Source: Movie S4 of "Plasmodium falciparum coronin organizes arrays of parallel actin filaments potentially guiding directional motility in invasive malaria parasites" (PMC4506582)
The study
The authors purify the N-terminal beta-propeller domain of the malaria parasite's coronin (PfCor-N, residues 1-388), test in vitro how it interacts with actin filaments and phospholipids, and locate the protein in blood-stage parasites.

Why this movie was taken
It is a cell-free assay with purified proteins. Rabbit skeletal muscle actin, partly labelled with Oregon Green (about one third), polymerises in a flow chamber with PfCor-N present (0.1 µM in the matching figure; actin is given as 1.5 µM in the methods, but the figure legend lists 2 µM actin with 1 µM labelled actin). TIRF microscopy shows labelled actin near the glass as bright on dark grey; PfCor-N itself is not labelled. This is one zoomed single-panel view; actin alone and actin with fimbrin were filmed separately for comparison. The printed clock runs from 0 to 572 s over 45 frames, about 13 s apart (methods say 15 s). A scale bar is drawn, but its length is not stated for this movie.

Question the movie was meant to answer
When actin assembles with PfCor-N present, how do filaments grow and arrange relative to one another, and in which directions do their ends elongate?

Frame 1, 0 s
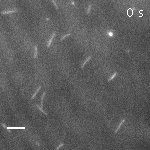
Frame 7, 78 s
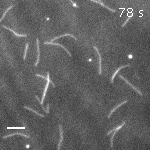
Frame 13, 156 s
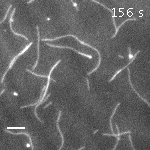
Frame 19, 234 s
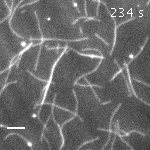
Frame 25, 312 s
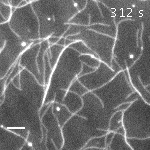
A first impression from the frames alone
Matching polarity and repeated contact are not enough for zippering. Both upper filaments keep their left ends nearly in place while their right ends advance, so their barbed ends probably face the same way. They meet near those left ends in several frames (about 26 s, 65–91 s and 130 s) as a V, yet never zipper and are apart at 143 s. The right tip of the upper one then overlaps the upper-left end of the arc at 143–156 s. The arc appears to extend mainly at its lower end, so this would be a head-to-tail, parallel overlap, yet it also comes apart (169–208 s). Over the same period the central pair zippers within about two frames. Parallel geometry is therefore probably not the limiting factor. Low PfCor-N occupancy at 0.1 µM, meeting angle, filament age (nucleotide state) or surface tethering of the left ends could decide. This weakens the notes' suggestion that matching polarity is what allows zippering.

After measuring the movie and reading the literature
Actin filaments touch without zippering; directions unproven
Two growing actin filaments touch near their ends and separate without zippering, but the movie does not show that they point the same way, and reversible side-by-side contact also occurs when the malaria protein is absent.

The decisive test, relative polarity at the contacts, could not be completed: it is unresolved in 2 of 2 contacts. The claim that matching polarity is not enough is therefore not supported.

The contacts are real. Two filaments in the upper centre meet early, form a V at frames 6-8, touch again at frame 11 and part at frame 12. At frames 8 and 11 their ends lie side by side over 6-8 pixels with about two filaments' brightness (278 and 254; arms 114-150). The upper one overlaps the arc at frames 12-16 and is free at frame 17. A nearby pair zippers fully by frame 4. So 2 of 2 named contacts end without zippering, beside one that succeeds.

Actin grows mainly at the barbed end, but these filaments also slide and turn, so a still end in the picture need not be the pointed end. Only the lower filament fits the description (left -0.14, right +2.72 px/frame). The upper one moves out equally at both ends (-1.28, +1.21), and before contact the arc's upper end moves more than its lower. Intensity marks favoured opposite polarity for the pair, against the reader, but follow a dim band fixed in the field, so I use them for neither side.

The control has reversible contact too. In actin alone, one pair merges, reopens, merges and reopens over frames 21-24; another overlaps at frame 24 (381; arms 124, 169), opens at frame 26, then stays partly joined to about frame 45. That second pair never separates cleanly, so it is a relative and not a copy. One crossing in S3 persists unzippered to about frame 20, and one in the fimbrin movie S5 from frame 13 on. These are examples chosen by eye, not rates. Methylcellulose above 0.2% can itself bundle actin; 0.5% was used here.

Causes remain untested. Angles overlap (57-77 degrees zippering, 42-75 failing; one pair each). The lower filament gains a partner at its right end, so it is not wholly incompetent. Low occupancy is plausible at 0.1 µM against a Kd of 0.956 µM, but the protein is unlabelled.

The paper reports only parallel bundles 'in all cases' and no failed encounters in Fig 5 or the passages read. For fascin, unstable connections are already counted, 69% stable between elongating bundles. What is left is two unexplained failures: ordinary. The clocks also disagree (10, 13, 15 s per frame), so durations are uncertain.

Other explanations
1) Pair not parallel, and PfCor-N rejects it. Not excluded, about 0.3; the intensity test leans this way but is confounded.
2) Parallel but under-occupied. 0.1 µM against Kd 0.956 µM makes sparse binding plausible (inference). Untestable because PfCor-N is unlabelled.
3) Meeting angle. One zippering pair 57 and 77 degrees, one failing pair 42-75, n=1 each, by hand. No separation seen, but no power either.
4) Filament age. L gains a partner at its newly grown right end, so L as a whole is competent; an age effect on its older left part is not excluded.
5) Tethered left ends. Against for U, whose left end travels; possible for L.
6) Optical crossing at different heights. Intensity sums cannot separate binding from overlap; less likely for the 6-8 px co-alignment. Methylcellulose at 0.5% may itself hold filaments together.

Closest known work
Nearest: PMC9479110 (opened, passages). Fascin, which prefers parallel filaments, in 0.5% methylcellulose: 69% of connections between elongating bundles are stable against 95% for non-elongating, with stable ones at more acute angles; long filaments bundle from a wide angle range (mean 65.5 degrees). Same: contacts that fail although a parallel-selective bundler is present. Differs: fascin, many events, mostly breakage between bundles. Left as new: only 2 unzippered contacts with PfCor-N, polarity unknown.
PMC2443286 (opened, passages): methylcellulose above 0.2% bundles actin alone (9.5 µM actin, different preparation).
PMC5404920 (opened, few passages): fimbrin bundles by TIRF with barbed ends marked; no failed-contact count seen.
PMC4943629 (opened, passages): P. berghei coronin; cites PfCor-N bundling, no encounter analysis seen.
PMC4506582: source, opened.

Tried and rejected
- Intensity along the contour as a polarity mark: pairwise best fits were mixed, and the mark is confounded with a lab-fixed dim band. Rejected in both directions, including where it favoured antiparallel.
- Bright-ridge fraction, S1 against S2: 0.165 to 0.103 in S1, 0.114 to 0.277 in S2. Supports bundling with PfCor-N, but density differs, and it is silent on failed contacts.
- Bright particle at the L tip (about 92,56 from f16): informs L only, ambiguous because another filament is bundled there.
- My first statement that S1 f23-28 showed 'the same' V without zippering was too strong: followed to f45, the pair stays partly joined.
- Not run: full encounter census, blind scoring, replicate chambers (none supplied). A check failed (missing library).

